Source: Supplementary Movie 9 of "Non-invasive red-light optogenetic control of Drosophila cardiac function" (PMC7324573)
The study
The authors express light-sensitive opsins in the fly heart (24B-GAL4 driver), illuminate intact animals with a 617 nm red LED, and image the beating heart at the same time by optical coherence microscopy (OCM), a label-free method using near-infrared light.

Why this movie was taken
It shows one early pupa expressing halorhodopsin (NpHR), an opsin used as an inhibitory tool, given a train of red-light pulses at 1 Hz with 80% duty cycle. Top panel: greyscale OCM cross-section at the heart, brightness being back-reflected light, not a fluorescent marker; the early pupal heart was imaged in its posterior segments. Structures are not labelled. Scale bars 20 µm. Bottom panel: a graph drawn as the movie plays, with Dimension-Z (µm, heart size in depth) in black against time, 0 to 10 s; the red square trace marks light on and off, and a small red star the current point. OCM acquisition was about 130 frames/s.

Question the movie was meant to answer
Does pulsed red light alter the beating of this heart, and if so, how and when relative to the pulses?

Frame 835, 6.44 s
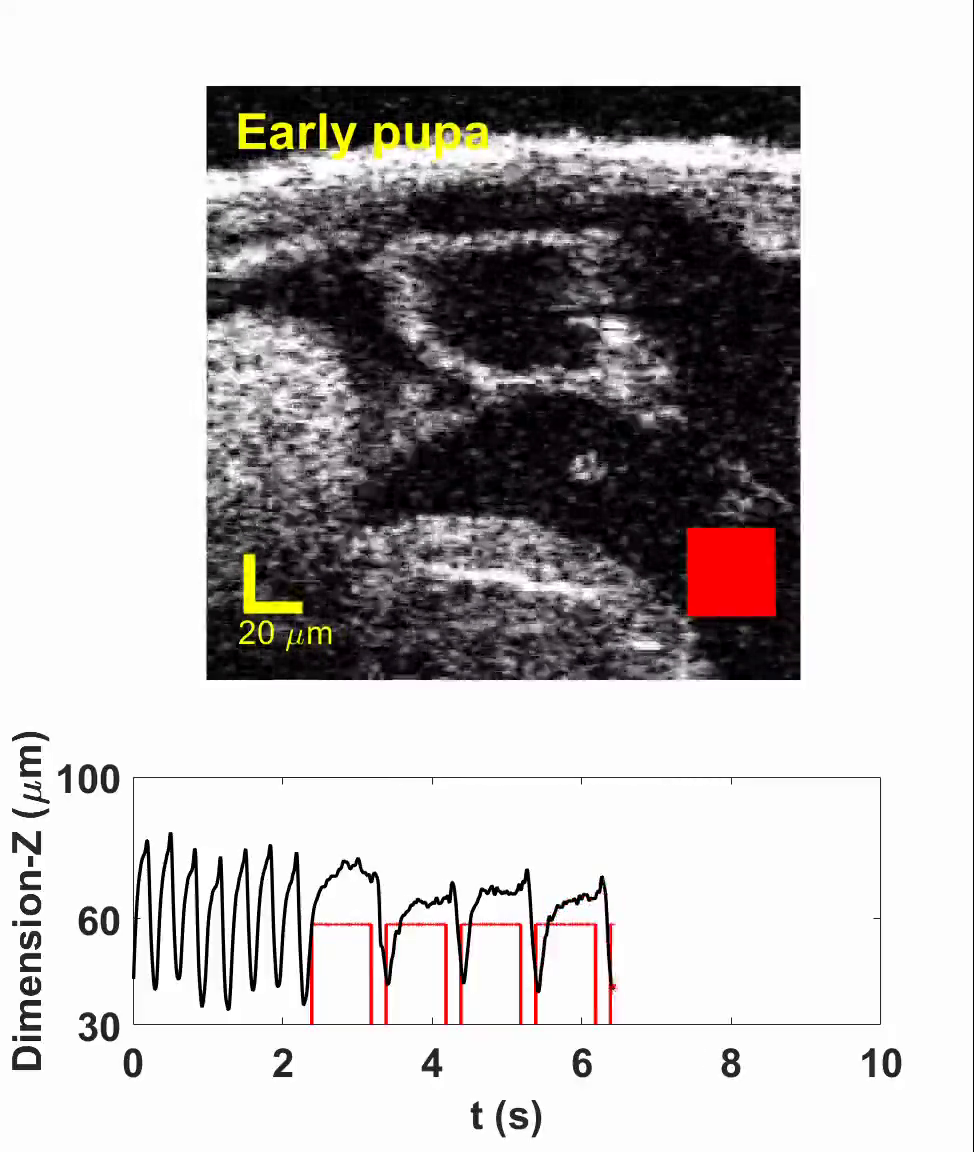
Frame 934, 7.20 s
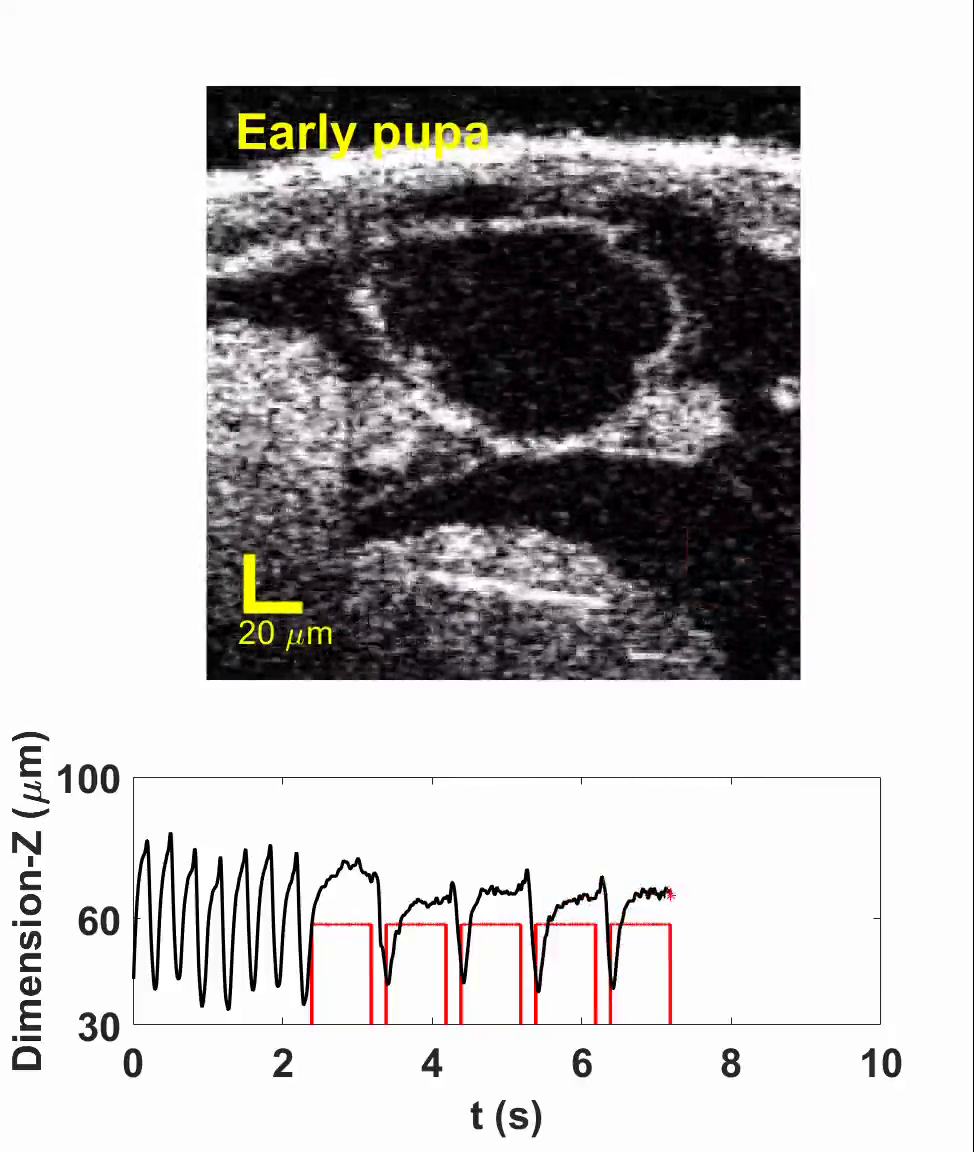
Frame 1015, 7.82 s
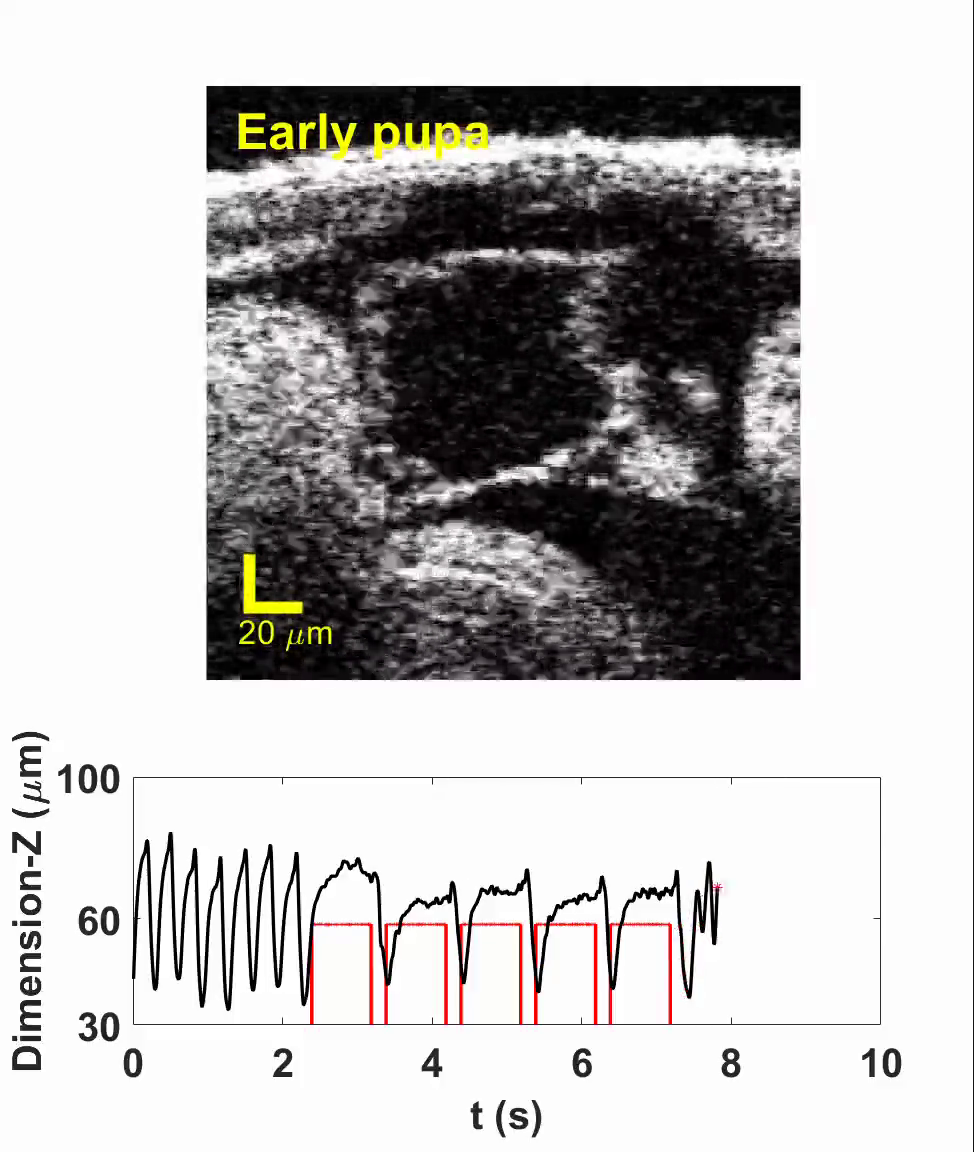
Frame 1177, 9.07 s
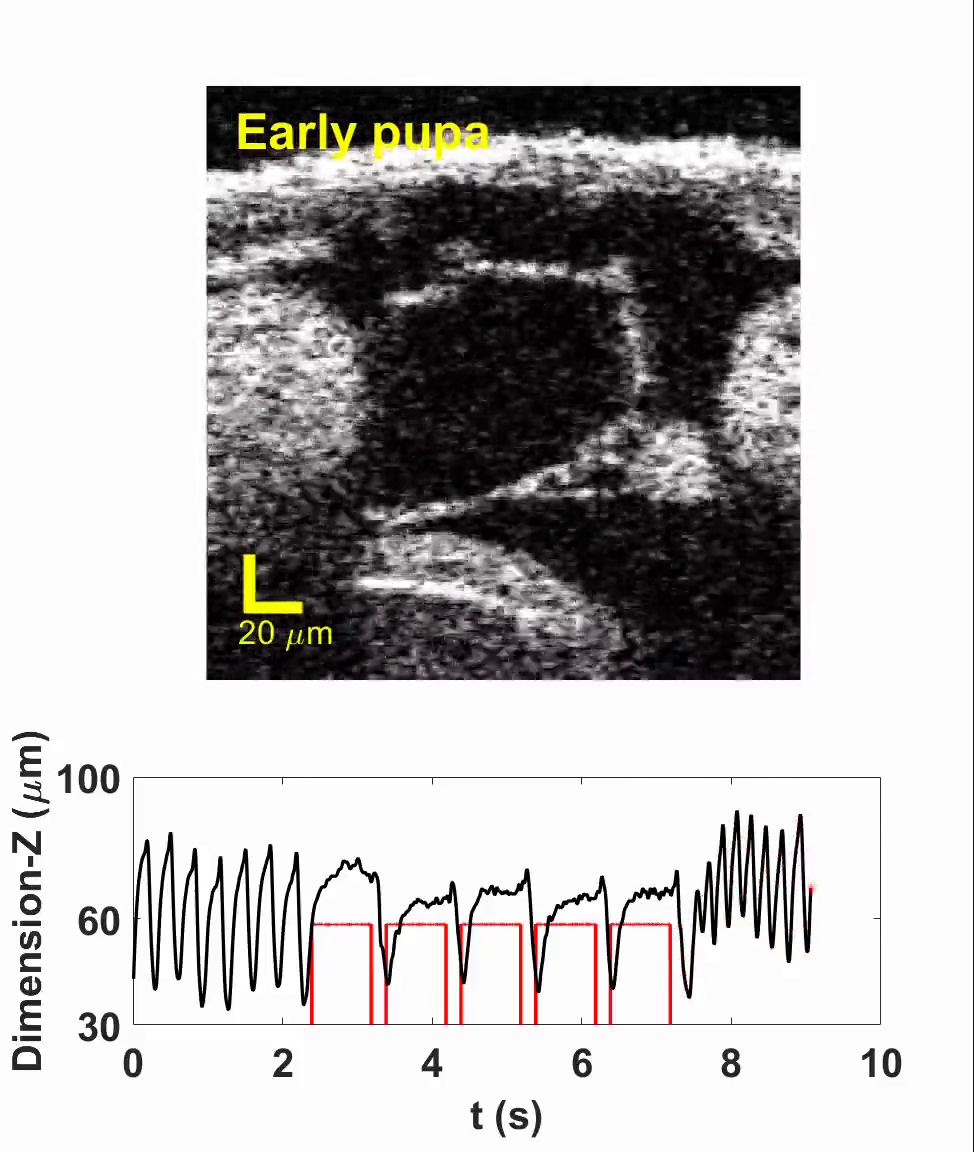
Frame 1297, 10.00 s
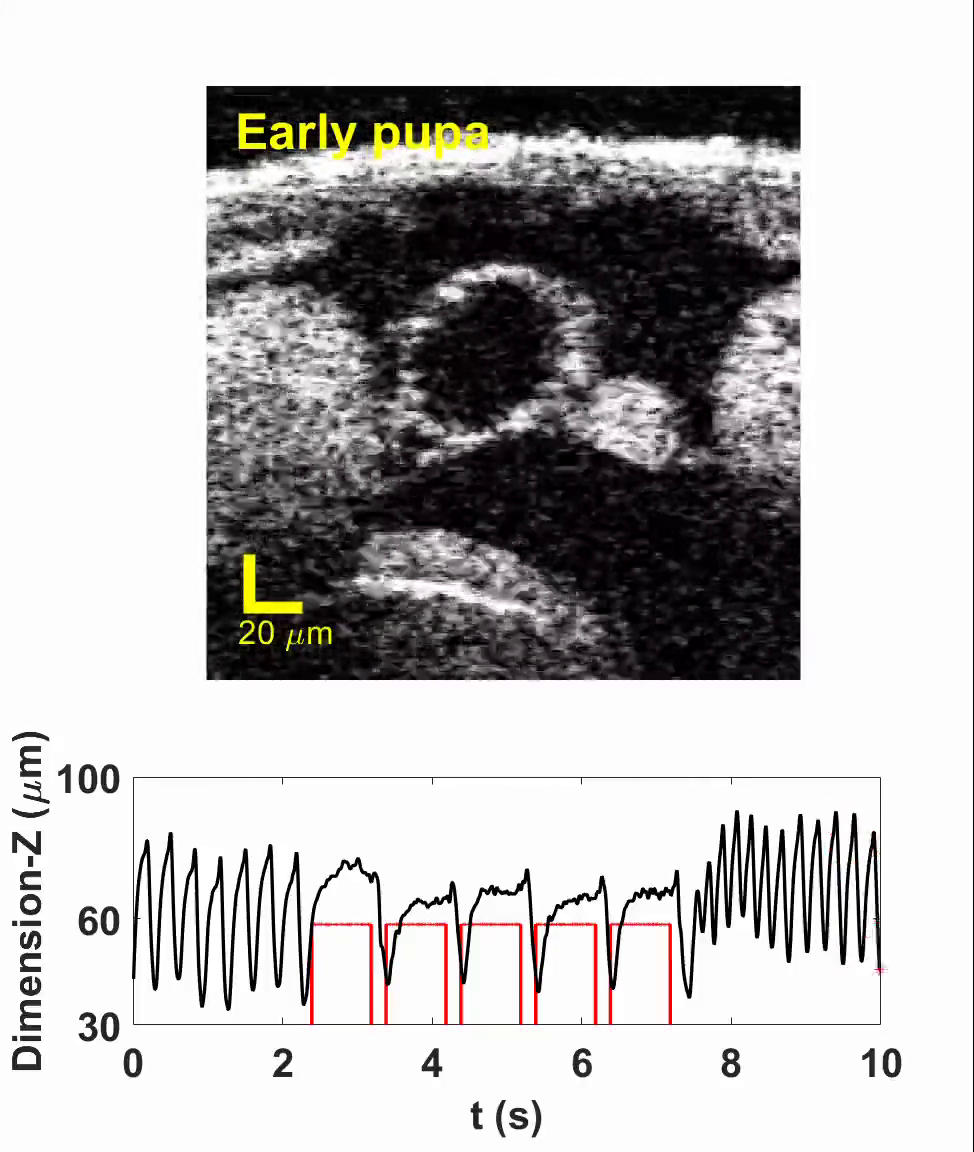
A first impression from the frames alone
The heart overshoots its resting rate after the train and slows in an ordered way over more than 2 s. Seen: beating is near 3 Hz before light and limited to 1 Hz during the train. After the last pulse, peaks are at first about 0.16 s apart (near 6 Hz). Intervals then lengthen through about 0.19 s to 0.24-0.26 s (near 4 Hz), and the rate is still above baseline at 10 s. Established: release from hyperpolarisation can produce rebound firing, and chloride-pump silencing can load cells with chloride. Inference: a slow variable built up over the five pulses (intracellular chloride, extracellular potassium, calcium-channel recovery, warming or stretch) drives the pacemaker and then decays. A decay of seconds is long for simple channel de-inactivation, so the time course itself may identify the cause. The background describes the opsin only as inhibitory and does not predict a lasting increase in rate.

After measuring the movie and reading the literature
Fly heart briefly races after pulsed light arrest
After five pulses of light that held a fly pupa's heart nearly still, the heart beat at about twice its normal rate and slowed over the next two to three seconds, a rebound the paper already reports and measures after steady light but does not mention for pulsed light.

The tests that would settle the cause are missing: no opsin-free animal received this train, no single 0.8 s pulse was given to this fly, and no ion or voltage was recorded. What follows is one train in one fly, set beside the paper's own group data.

The observation holds. Before light the heart beats at 3.0 Hz. Each pulse holds it relaxed, with one contraction per gap. After the fifth pulse all 22 measured intervals (11 between peaks, 11 between troughs) are shorter than all 6 baseline ones. They start at 0.15-0.19 s, about twice the resting rate, and lengthen to about 0.25 s when the record ends, still about 30% fast. The raw images agree. The slowing is ordered but not strictly monotonic, and its time constant cannot be fixed from 2.8 s.

It repeats in part. Of five other movies, two show a clear prompt overshoot: movie 6, an early pupa after 10 s of light (2.1 Hz before, 4.7 Hz over three beats, then 3.5 Hz), and movie 8, a larva after a 1 Hz train, more mildly. Movie 13, after 5 s of light, goes the other way at first: 1.66 Hz against about 1.93 Hz before, with only a weak late rise. Movie 11, after 1 s, shows none, as the paper states. Movie 10 is too irregular.

The source paper already holds the phenomenon. Fig. 5 measures it in 18 NpHR early pupae: none on average after 1-2 s, then 130, 141 and 177% after 5, 10 and 20 s of steady light, with exponential decay named in the Discussion. For pulse trains the paper plots it without remark: in Fig. 4d, beats crowd and then spread after both trains with a full rest period in the one early pupa shown, while text and caption say the rate returned to resting. Movie 9 may be part of that same recording.

The best explanation is opsin-dependent rebound after hyperpolarisation. One wild-type early pupa shows no evident change with steady light, which argues against heating, and overshoot grows with arrest duration. That something accumulates is inferred. Chloride loading is plausible, since chloride's equilibrium potential lies above rest in the larval heart, and so is a potassium surge, shown in mouse brain slices. Neither was measured here; channel recovery and stretch remain open. The first reader's hope that the time course identifies the cause is not supported.

What is left as new is small: pulses may add up across 0.2 s gaps. Four seconds of total light is close to the five that already give overshoot, and flies differ widely.

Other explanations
1. Channel recovery from inactivation (Ca or HCN-like), about 25%: fits an early burst; as sole cause it fits poorly with overshoot growing from 5 to 20 s of arrest and mean recovery of 4.6-10.9 s. Not tested. 2. Stretch, filling or nervous feedback, about 20%: diastolic size reaches 85-90 um after against 78-84 um before and tissue shifts; size stays high while rate falls, which is against it. Not tested. 3. Direct LED heating, under 5%: WT panel shows no evident change; one animal, not this train. 4. Spontaneous rate change or heart reversal, about 5%: against it, timing to light-off here, in movie 6 and after both completed trains of the one early pupa in Fig. 4d. No long unlit recording was available. 5. Plotting or playback artefact, under 2%: raw images agree.

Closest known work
Nearest: PMC7324573 (source, opened): same genotype and stage, overshoot with decay after continuous arrest of 5 s or more. Left as new: only that it also follows a train of shorter pulses, which the paper draws (Fig. 4d) but does not describe. PMC6789470 (opened by passages): same driver and NpHR stock in larvae, NpHR hyperpolarises and arrests the heart; no post-light overshoot in the passages returned. PMC10400552 (opened by passages): rebound K+ surge after halorhodopsin in mouse cortical slices; different tissue and 90 s light. PMC12369306 (search opening only): optogenetically mediated rebound in mouse visual cortex.

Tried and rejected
Automatic lumen segmentation leaked and was dropped. The first digitisation took axis ticks as peaks; corrected. Free-floor fits do not constrain tau. In movie 8, one image component failed after 8.6 s (false 9 Hz) and was ignored; two others agree. My earlier count called movie 13 positive from coarse bins; finer intervals show it slow first and weak later, so I withdrew it as a repeat. Movie 10: one image component rises (2.6 to 4.4 Hz), the others are flat or unusable, so not judged. Searches found no separate report of pulse-train overshoot in fly heart.

